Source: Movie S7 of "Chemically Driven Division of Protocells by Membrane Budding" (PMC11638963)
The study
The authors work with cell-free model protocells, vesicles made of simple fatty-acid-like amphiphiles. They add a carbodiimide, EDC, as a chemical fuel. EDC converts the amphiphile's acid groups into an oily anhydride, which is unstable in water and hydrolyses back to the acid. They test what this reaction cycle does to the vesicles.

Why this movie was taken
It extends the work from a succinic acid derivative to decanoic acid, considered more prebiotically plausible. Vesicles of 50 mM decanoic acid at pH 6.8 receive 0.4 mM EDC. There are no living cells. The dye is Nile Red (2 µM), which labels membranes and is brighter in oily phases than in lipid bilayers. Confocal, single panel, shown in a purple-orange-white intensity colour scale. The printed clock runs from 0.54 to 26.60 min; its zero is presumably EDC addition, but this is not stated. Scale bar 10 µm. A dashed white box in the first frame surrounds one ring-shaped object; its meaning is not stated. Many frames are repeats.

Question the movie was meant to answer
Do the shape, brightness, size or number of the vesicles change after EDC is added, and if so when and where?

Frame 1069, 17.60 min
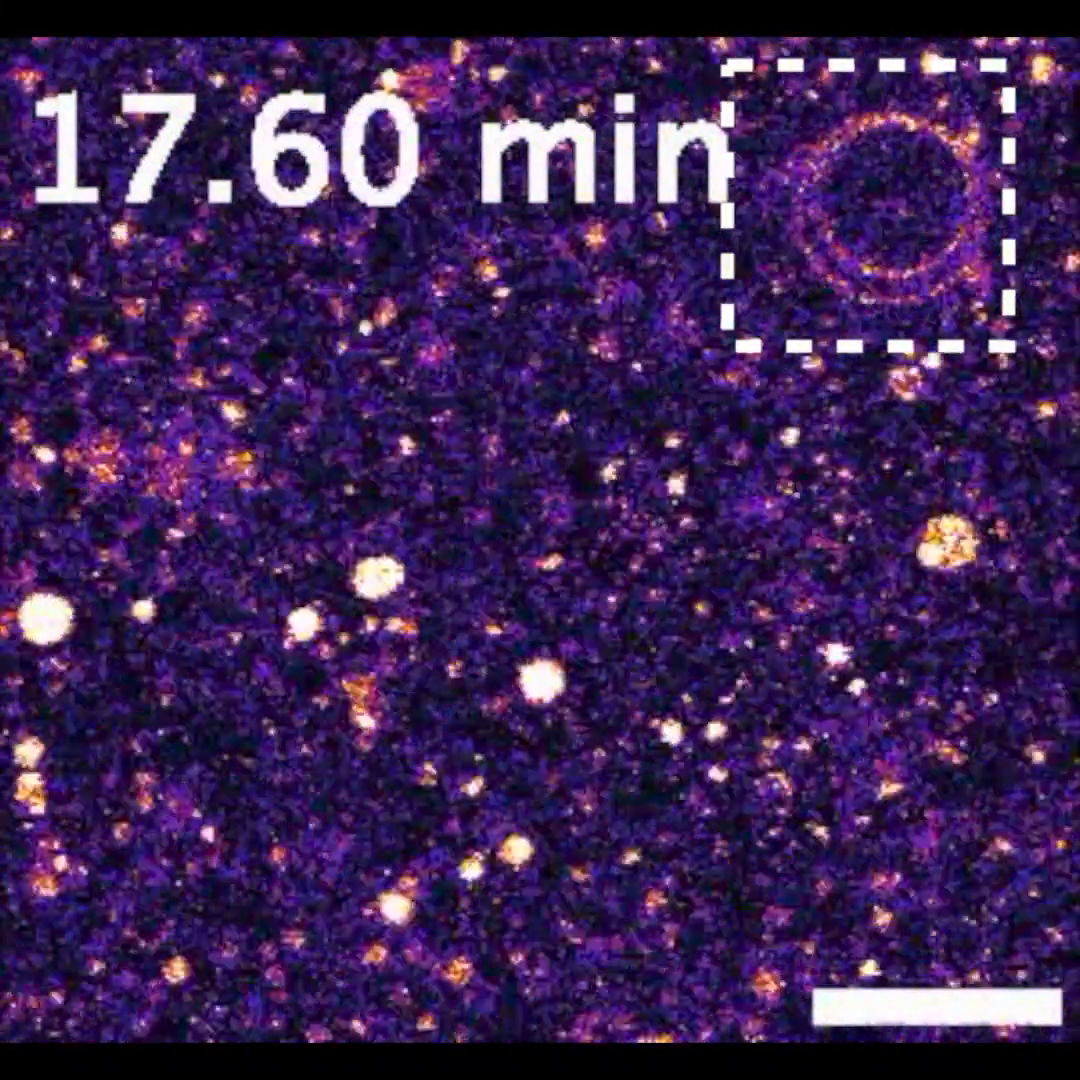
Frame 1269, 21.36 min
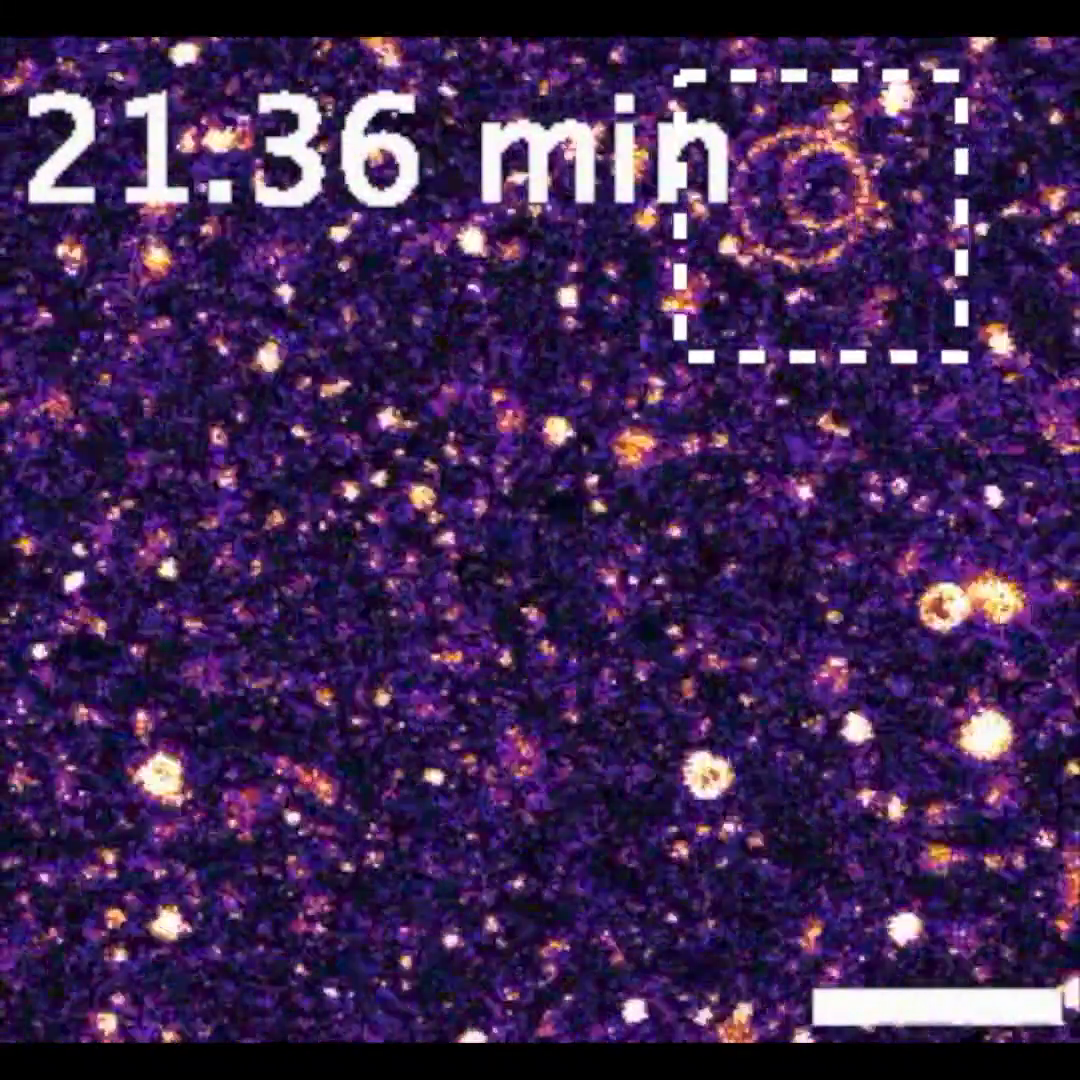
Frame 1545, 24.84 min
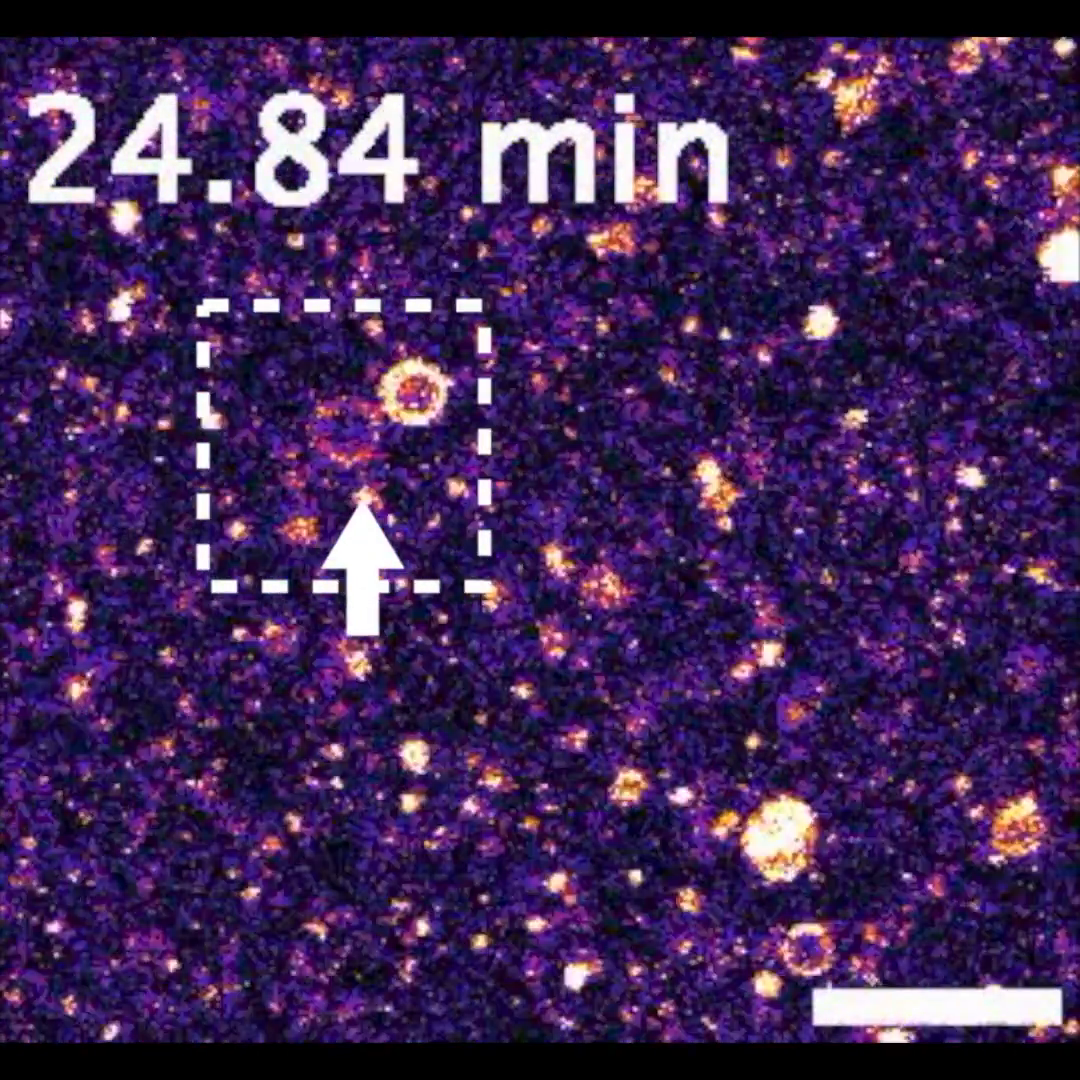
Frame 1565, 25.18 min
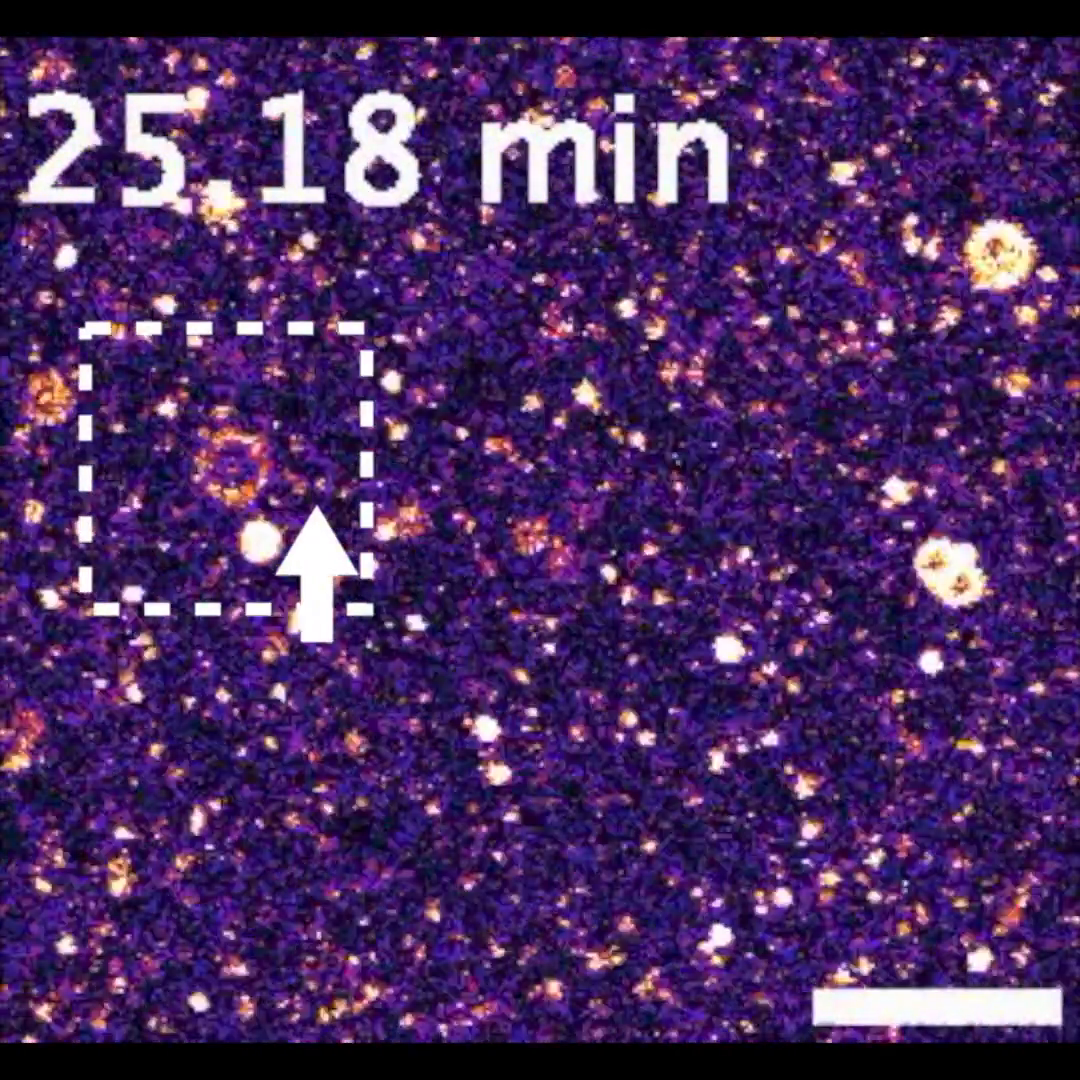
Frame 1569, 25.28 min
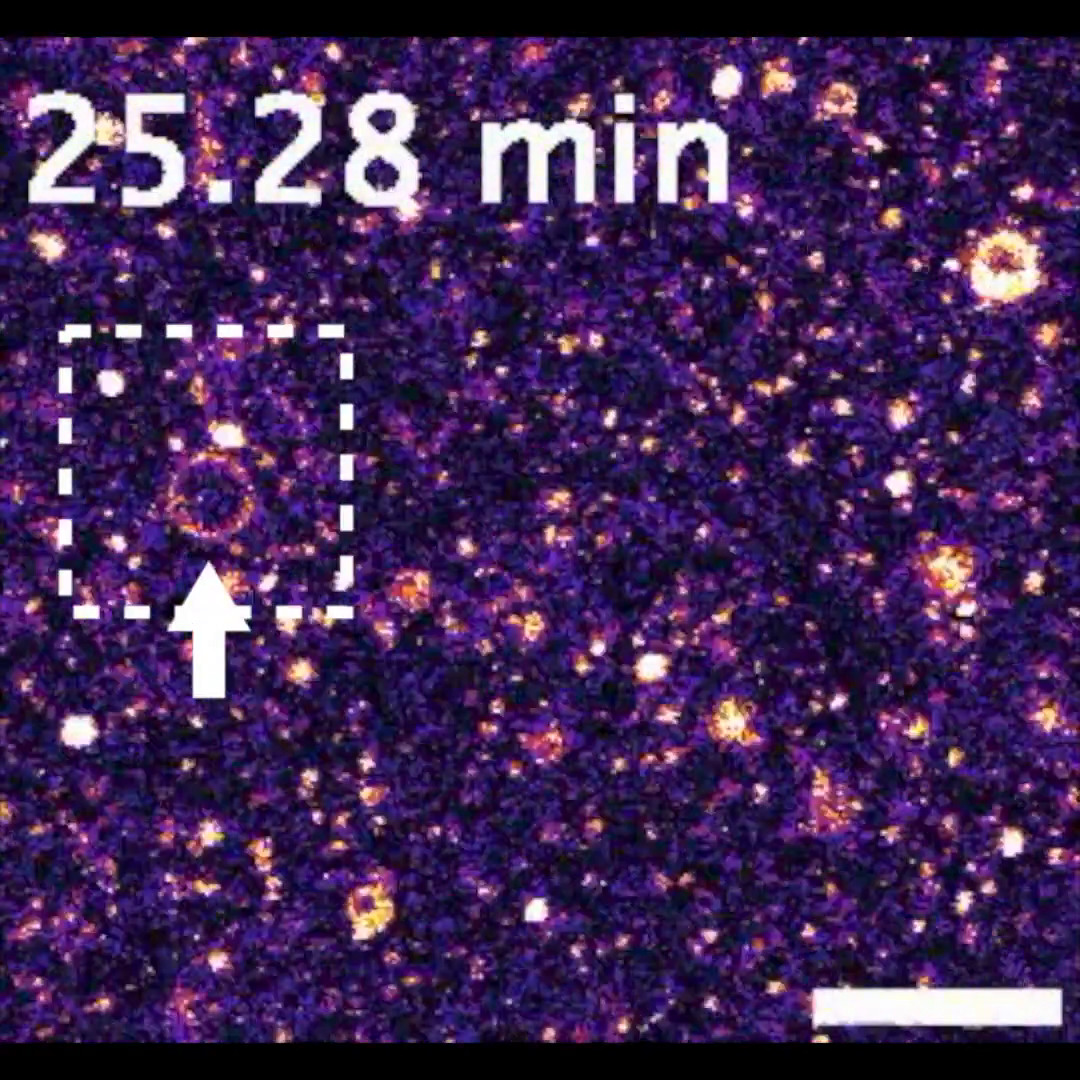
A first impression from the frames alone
A nested vesicle abruptly becomes a two-lobed pair sharing a wall. Seen: concentric rings about 5.4 and 3.3 µm across persist to 21.74 min, then by 21.82 min a straight wall crosses a two-lobed outline about 6 by 4 µm. The pair is plain at 23.20 min. Known: an off-centre cut through one sphere gives a circle, not a pinched outline. Inference: the inner vesicle may have been expelled through a transient hole, the outer membrane may have constricted around it, or the two may have fused partially with a shared septum. An expelled inner vesicle should leave lobes near 5.4 and 3.3 µm. The observed larger lobe of about 4.2 µm fits simple expulsion poorly unless membrane or volume was lost or the section is off-centre. Septum brightness could discriminate: two adhering bilayers should be about twice a free wall, a hemifused septum about equal.

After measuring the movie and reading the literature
Nested fatty-acid vesicle becomes a two-chamber bubble
In one filmed vesicle, a vesicle holding a smaller one inside it became, within about five seconds, two side-by-side chambers divided by a flat wall about as bright as one membrane rather than two, which suggests, but does not prove, that the two had partly fused.

This is one event in one vesicle, and the tests that would prove its mechanism (leaflet dye, lumen dyes, z-stack, EDC-free movie) cannot be run on this material.

Seen: the tracked decanoic-acid vesicle is a vesicle inside a vesicle from 19.9 to 21.74 min, with an outer ring of 5.38 um and an inner ring of 3.15 um. The outer wall is sharp, so the focal plane is near its equator. The inner ring touches the outer in 10 of 11 fits at frames 1237-1276. Between kept frames 1291 and 1294, 4.8 s apart, the nested rings are replaced by a two-lobed body with a straight wall across it. The centre barely moves and no other ring is near. Noise grain and clock are continuous. The pair then tumbles as one unit for about two minutes. The observation is confirmed.

The first reader proposed septum brightness as the discriminator. In 12 frames the septum's peak is 0.96 times a free wall (95% CI 0.87-1.06). Where the inner vesicle touched the outer wall before the change, the peak was 1.54 times a single wall in 10 frames; one of those overlaps the septum range. The integrated control (2.1 times) is inflated by background and I rely on the peak. Fitted angles imply septum and wall tensions that are equal, 1.00 with SD 0.10, and 0.99 with SD 0.07 after the pair shrinks near 23.3 min, although the first pair frame gives 0.76. Together these favour one bilayer in the septum.

Inferred: a nested pair that hemifuses and widens its shared patch already has double-bubble topology, so no ejection or pinching is needed. Against a pure form of this, the outer compartment loses about half its volume and total membrane falls by about a third, so a leak or rupture probably accompanies the change. Rupture and resealing, or expulsion followed by hemifusion, would end in the same state and remain open.

The source paper shows both states in Figure 3A and calls the process 'internal membrane reorganization' leading to 'complete division'. In what I read, the septum is not measured and partial fusion is not mentioned. The bright ring labelled 'Second division' is probably a passing vesicle: a similar one lies beside both lobes at frame 1429, and a dim two-lobed form is seen at 1552. Later frames show one dim ring, so a later separation is possible. Cellular hemifusomes show the same two topologies in static images, with interconversion suggested; oil-treated giant vesicles form a related shape without a septum.

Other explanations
1. Expulsion through a transient hole, the two then adhering (17%). For: volume and membrane loss; small lobe near inner volume. Against: adhering bilayers should be brighter, as in the control. Expulsion followed by hemifusion would look the same and is not excluded.
2. Outer wall ruptures and reseals onto the inner vesicle, sharing its wall (17%). For: area and volume loss; single-bilayer septum. Against: no open-edge frame seen, but sampling is 3-5 s, so weak.
3. Constriction or division of the outer membrane (5%). Against: the inner ring vanishes at the same moment and no neck precedes it.
4. A second vesicle drifting against the mother (4%). Against: no approaching ring; outer ring shrinks at the same moment; the pair tumbles together for 2 min.
5. Focus, zoom or splice artefact (2%). Against: noise grain unchanged, rings sharp, clock continuous.

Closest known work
Nearest, opened (passages): PMC12085569, hemifusomes in cells by cryo-ET, with an inner vesicle hemifused to the luminal side ('flipped') or side by side ('direct'), one shared bilayer, interconversion suggested. Same: both topologies and three-wall junction. Left as new: one live, protein-free, micrometre-scale nested-to-side-by-side change in a fatty-acid vesicle, with hemifusion inferred.
PMC11267425, opened (passages): oil turns giant vesicles into single-/double-bilayer segments, bilayers counted by brightness. Differs: no membrane across the intersection plane.
PMC9224789, opened by term search only, no match.
Abstracts only: PMC5374201 (arrested hemifusion of giant vesicles, SNAREs, outside contact); PMC8785185 (daughters formed inside giant vesicles); PMC4197780 (swell-burst cycles).

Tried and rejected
Off-centre section: rejected, outer wall sharp. Zoom or splice: noise autocorrelation unchanged. Double-bubble fits at 1309 and 1378 latched onto one lobe and were excluded. First fit run returned nothing, probably a timeout. Ring fits at 1147-1189 often followed the inner ring, so 7.95 um rests on 2 fits (1180, 1189) and the images. Oil lens at the junction: looked for, not shown. Septum curvature: not tested, as a straight septum was imposed.

